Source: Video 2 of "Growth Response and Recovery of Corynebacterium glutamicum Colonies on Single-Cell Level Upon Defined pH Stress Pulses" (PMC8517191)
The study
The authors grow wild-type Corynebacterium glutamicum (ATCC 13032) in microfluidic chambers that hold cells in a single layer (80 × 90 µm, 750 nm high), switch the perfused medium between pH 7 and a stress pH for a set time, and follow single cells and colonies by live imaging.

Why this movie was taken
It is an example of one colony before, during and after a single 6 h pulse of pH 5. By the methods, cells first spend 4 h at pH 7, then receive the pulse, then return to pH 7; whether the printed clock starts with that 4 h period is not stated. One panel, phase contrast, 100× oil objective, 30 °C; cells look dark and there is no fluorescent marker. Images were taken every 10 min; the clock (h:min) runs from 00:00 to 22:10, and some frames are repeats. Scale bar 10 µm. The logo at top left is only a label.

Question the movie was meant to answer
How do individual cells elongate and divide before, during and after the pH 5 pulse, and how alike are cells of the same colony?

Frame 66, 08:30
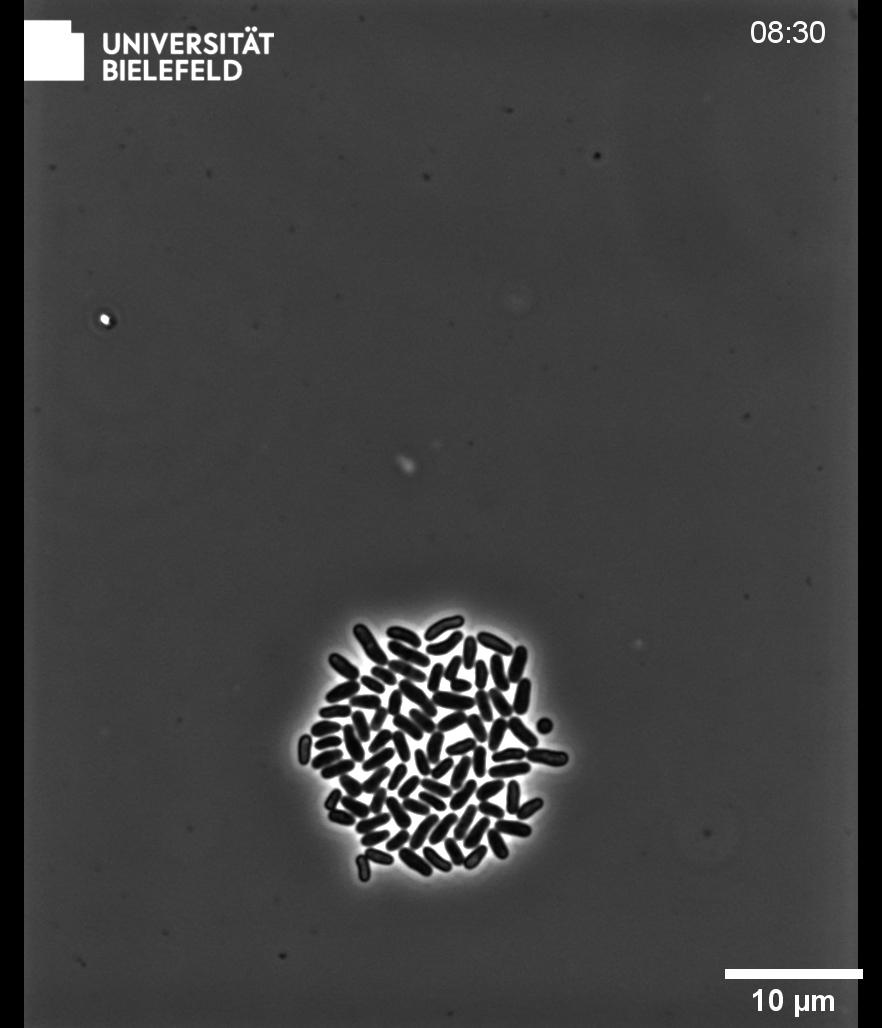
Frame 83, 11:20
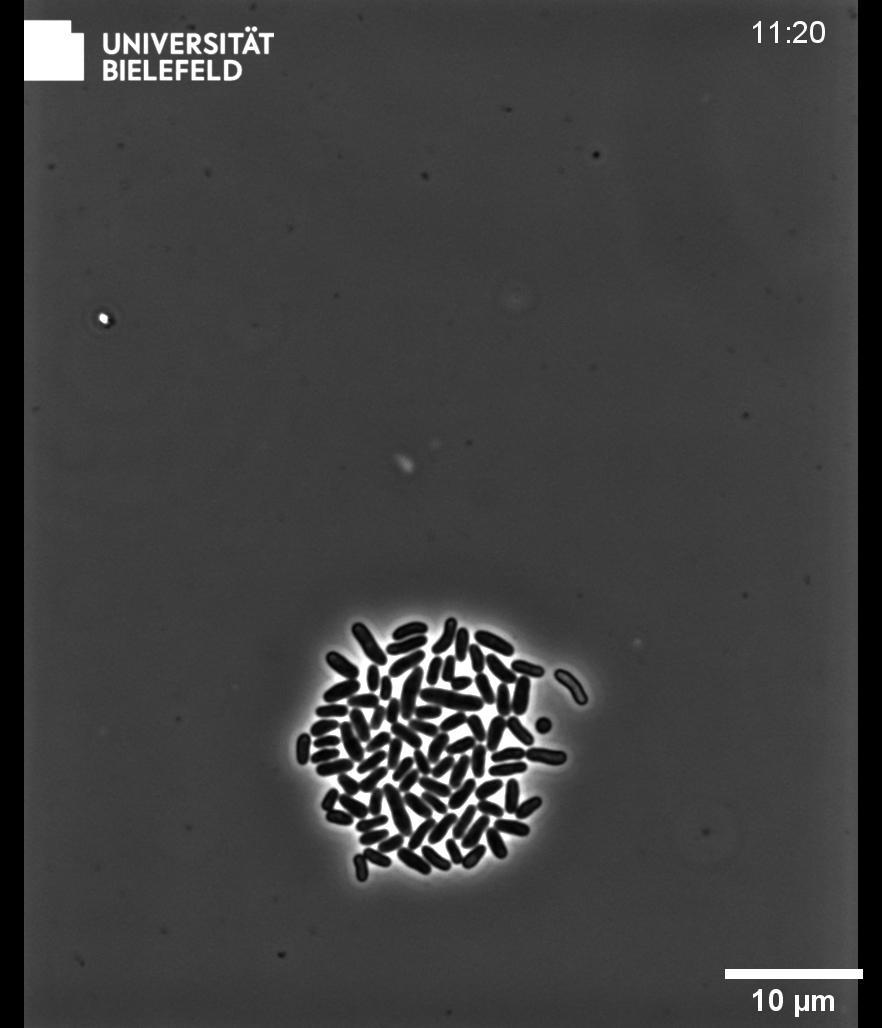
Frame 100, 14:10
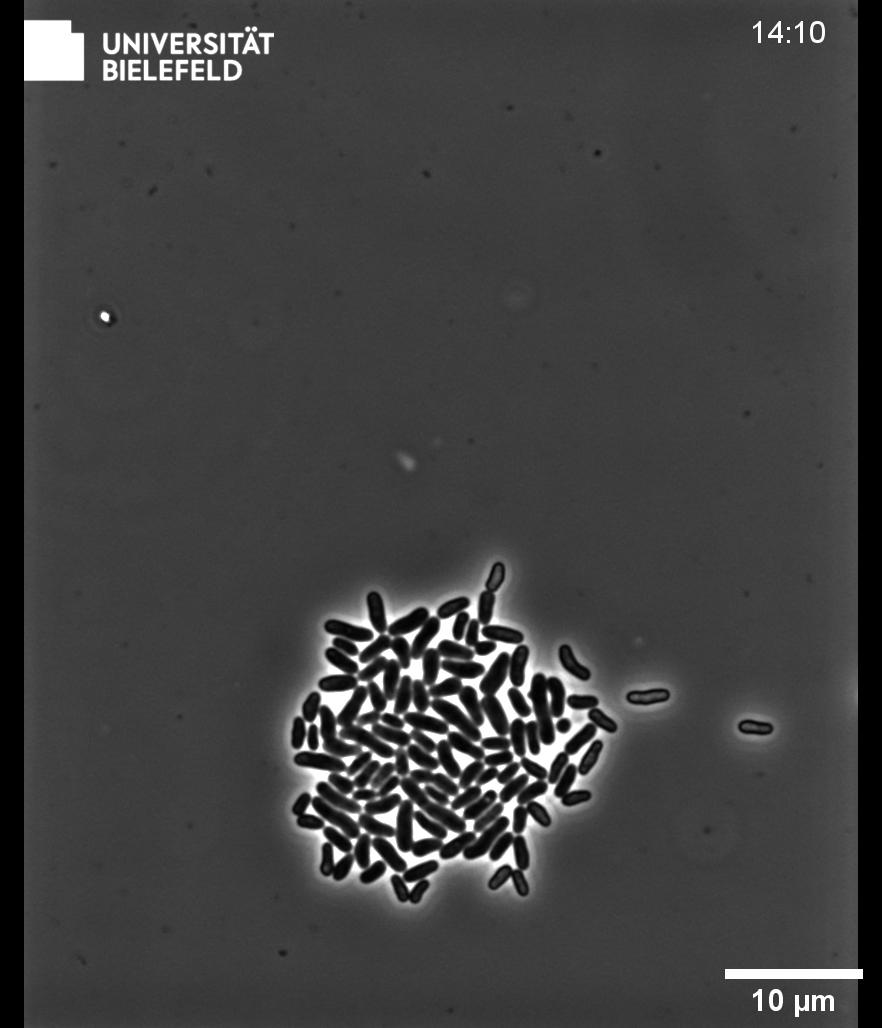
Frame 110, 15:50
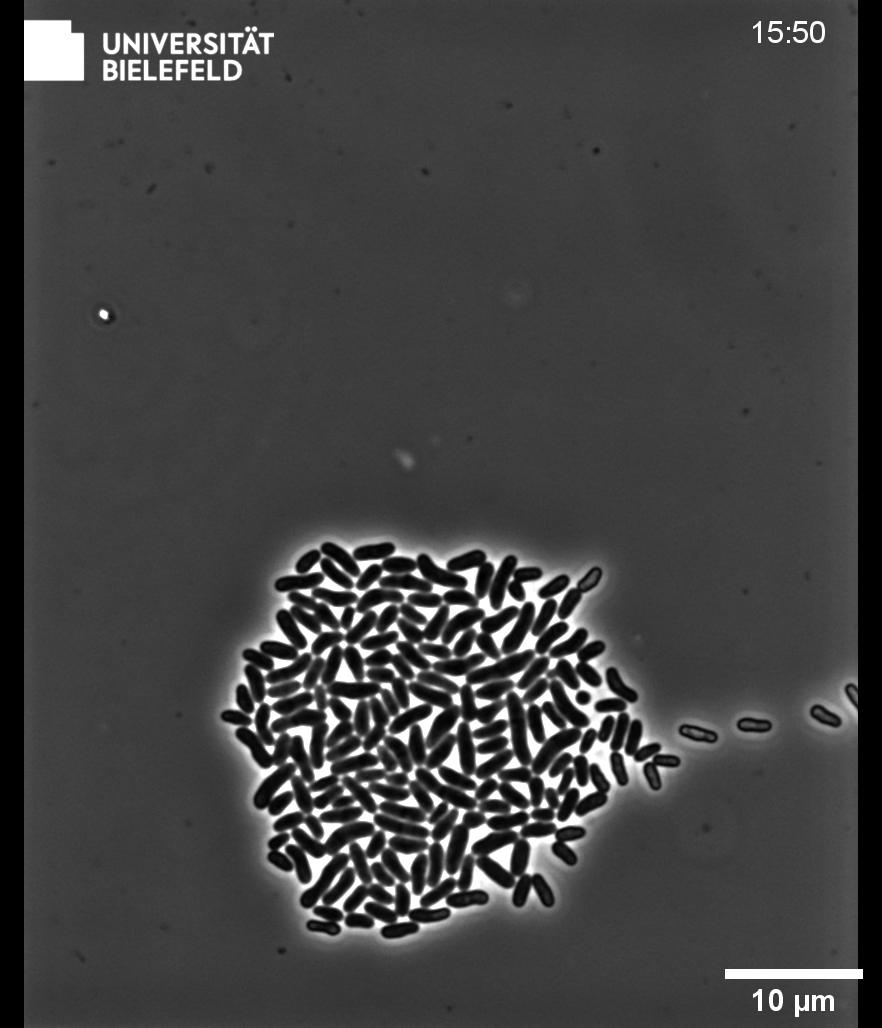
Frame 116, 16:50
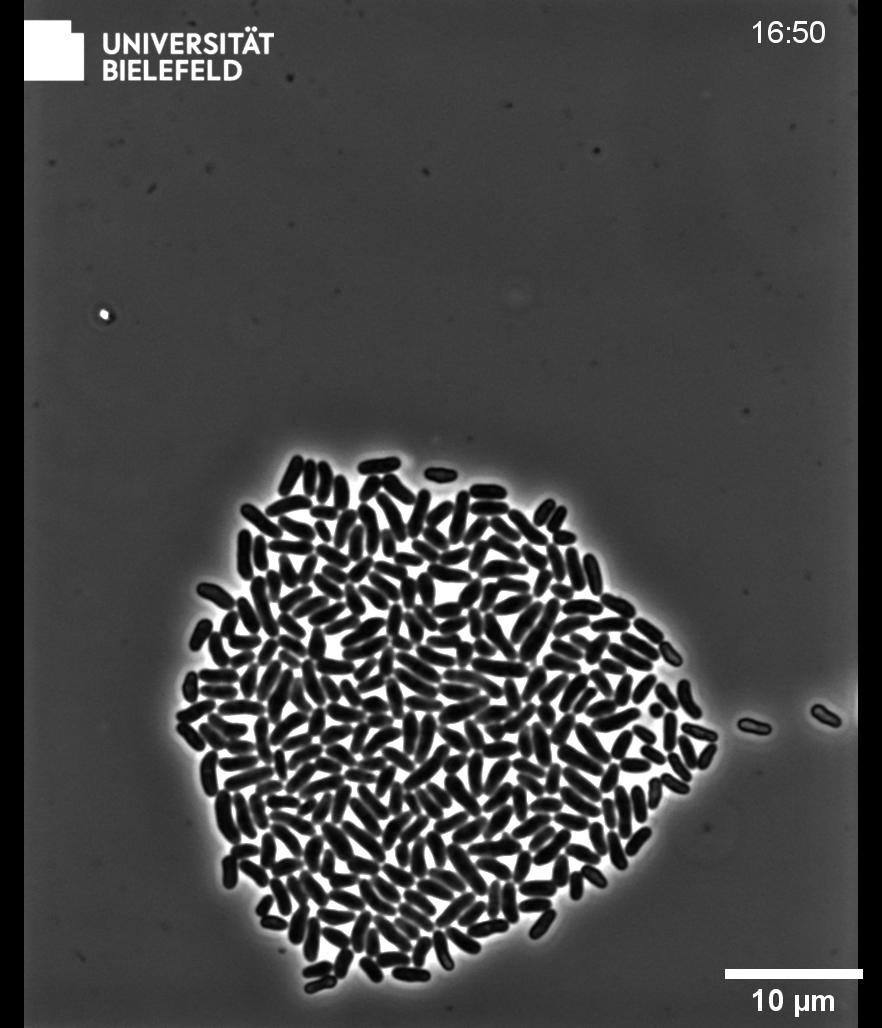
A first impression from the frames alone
Abnormal width begins under acid and is passed on for hours. Seen: the central rod thickens as well as lengthens while still in the presumed acid phase. After recovery, a thick rod bends and splits by 16:40, a thick tapered rod divides off centre at 18:00, and probably again by 18:50, with one product staying thick each time. Established: corynebacteria insert wall at the poles and pass on old poles and side wall. Inference: a width defect acquired during slow acid growth may be carried by an inherited old pole rather than by genetic change. Tracing through the crowd is not continuous.

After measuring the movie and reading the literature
One thick bacterium line after pH shock
In one colony, one bacterium slowly got fatter during a six-hour pH shock, and one line of its descendants stayed unusually thick for about seven hours after it first divided; why is untested.

The tests that would settle the cause are missing: no labelled wall, no unpulsed colony, no second 6 h chamber. What follows is one lineage in one colony.

The first reader saw a central rod thicken during the presumed acid phase and thick descendants later, but could not join them. The pixels join them, with changes. The colony stops growing at about 04:00 and resumes at about 10:00. Between 05:00 and 09:50 the rod widened 13-20% and lengthened 13-15%, while tracked neighbours kept a median width ratio of 1.00. It was already about 15% wider than the median at the start, and it thinned as it later elongated fast. A few others widened on restarting, so the change may belong to leaving arrest.

After its first division at about 12:20, one branch can be followed by eye in 45 of 45 frames to 19:10, through nine divisions, and was outlined in 39. It includes all three later events named by the first reader. The cell is locally widest in 30 of 39 frames. Ranked without seeds it is widest in 2 of 3 whole frames, but not among the top eight at 15:50.

Profiles show a thick zone with thinner arms. Over seven intervals within cycles the cell gained 5.83 µm, and the zone above 1.1 µm gained 0.65. In 5 of 7 profiled divisions the zone lies beside the newest end. The thick product kept the older pole in only 2 of 8 divisions. A strict old-pole rule is therefore out. Passive persistence of old side wall fits better, since this bacterium is known to add wall at its poles, but this is inference.

Several results go against it. The zone above 1.1 µm was absent during the stress phase and appeared by 13:50, so it was not simply made under acid. Its length varies from 1.0 to 2.0 µm. Of five sister pairs measured, four differ clearly and one is nearly equal, and on median width the sister is sometimes the wider. I followed the thicker sister each time. A continuing width defect or selection remains possible.

Videos 1 and 3, with 2 h pulses, show no such cell but have similar width tails. Video 4, titled pH 10, is the same footage as this one, titled pH 5. Division 2.4 h after 10:00 fits the pH 5 data, so acid is likely, not certain.

The paper plots lag and length only; two supplementary image figures could not be seen. The nearest paper opened, on E. coli in acid, reports division time by pole age, not width. Measuring more 6 h chambers would come first.

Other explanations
1. Inherited oldest pole (first reader): where pole age can be read by eye, the thick product holds the older pole in 2 of 8 divisions (f91, f95) and the newer one in 6 of 8. This excludes a strict old-pole rule; it does not prove a new-pole rule, since 6 of 8 is within chance. About 0.07.
2. Continuing width-control defect (mutation or lasting wall change): for it, the block appears after the pulse and width stays at least about 1.3x the local median; against it, thin arms on the same cell and thin sisters. About 0.25.
3. Selecting the thicker sister among ordinary variation and crowding: for it, similar tails elsewhere (p99/median 1.28-1.49 in Videos 1 and 3; 1.32-1.35 here) and absence from the top 8 at f110; against it, widest in 2 of 3 whole frames. About 0.22.
4. Focus or halo artefact: neighbours stay at 1.00. About 0.06.
Which stress: one of the titles on the shared footage is wrong. Growth stops at about 04:00 and resumes at about 10:00; the founder divides 2.3-2.5 h later, within the 6 h pH 5 data (mostly 1.5-5.5 h) and before the earliest pH 10 divisions (about 7.5 h). pH 5 about 0.9, inferred.

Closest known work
Nearest opened apart from the source: PMC4694651 (opened in part): E. coli at pH 6 shows old-pole/new-pole asymmetry over generations. Same: acid, lineage, pole age. Different: division time rather than width, constant acid rather than a pulse, another growth mode. PMC8517191 (opened, source): same data, lag and length only. Left as new: one thick branch followed over 9 divisions, with the thick zone and thin arms measured. Abstracts or openings only, so not tests: PMC4285798 (DivIVA-RodA, polar wall growth in C. glutamicum), PMC8262863 (polar growth without RodA), PMC5296602 (ethambutol blocks apical growth), PMC3566199 (off-centre septa are normal in C. glutamicum, so off-centre division is ordinary), PMC4894450 (shape between generations in Caulobacter).

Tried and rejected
Fraction of cells above 1.35x median as a between-movie test: does not discriminate; edge and detached cells and Video 1's optical rings inflate it. Video 4 as an alkaline comparison: rejected, same footage. Strict old-pole rule: rejected, 2 of 8. My own earlier idea that the block was made under acid and simply kept: not supported, 0.00 µm above 1.1 µm at f60-f80. Not measured: width during the 2 h pulses of Videos 1 and 3, the other branches of the founder, the branch after f130, and the 4 remaining sister pairs.

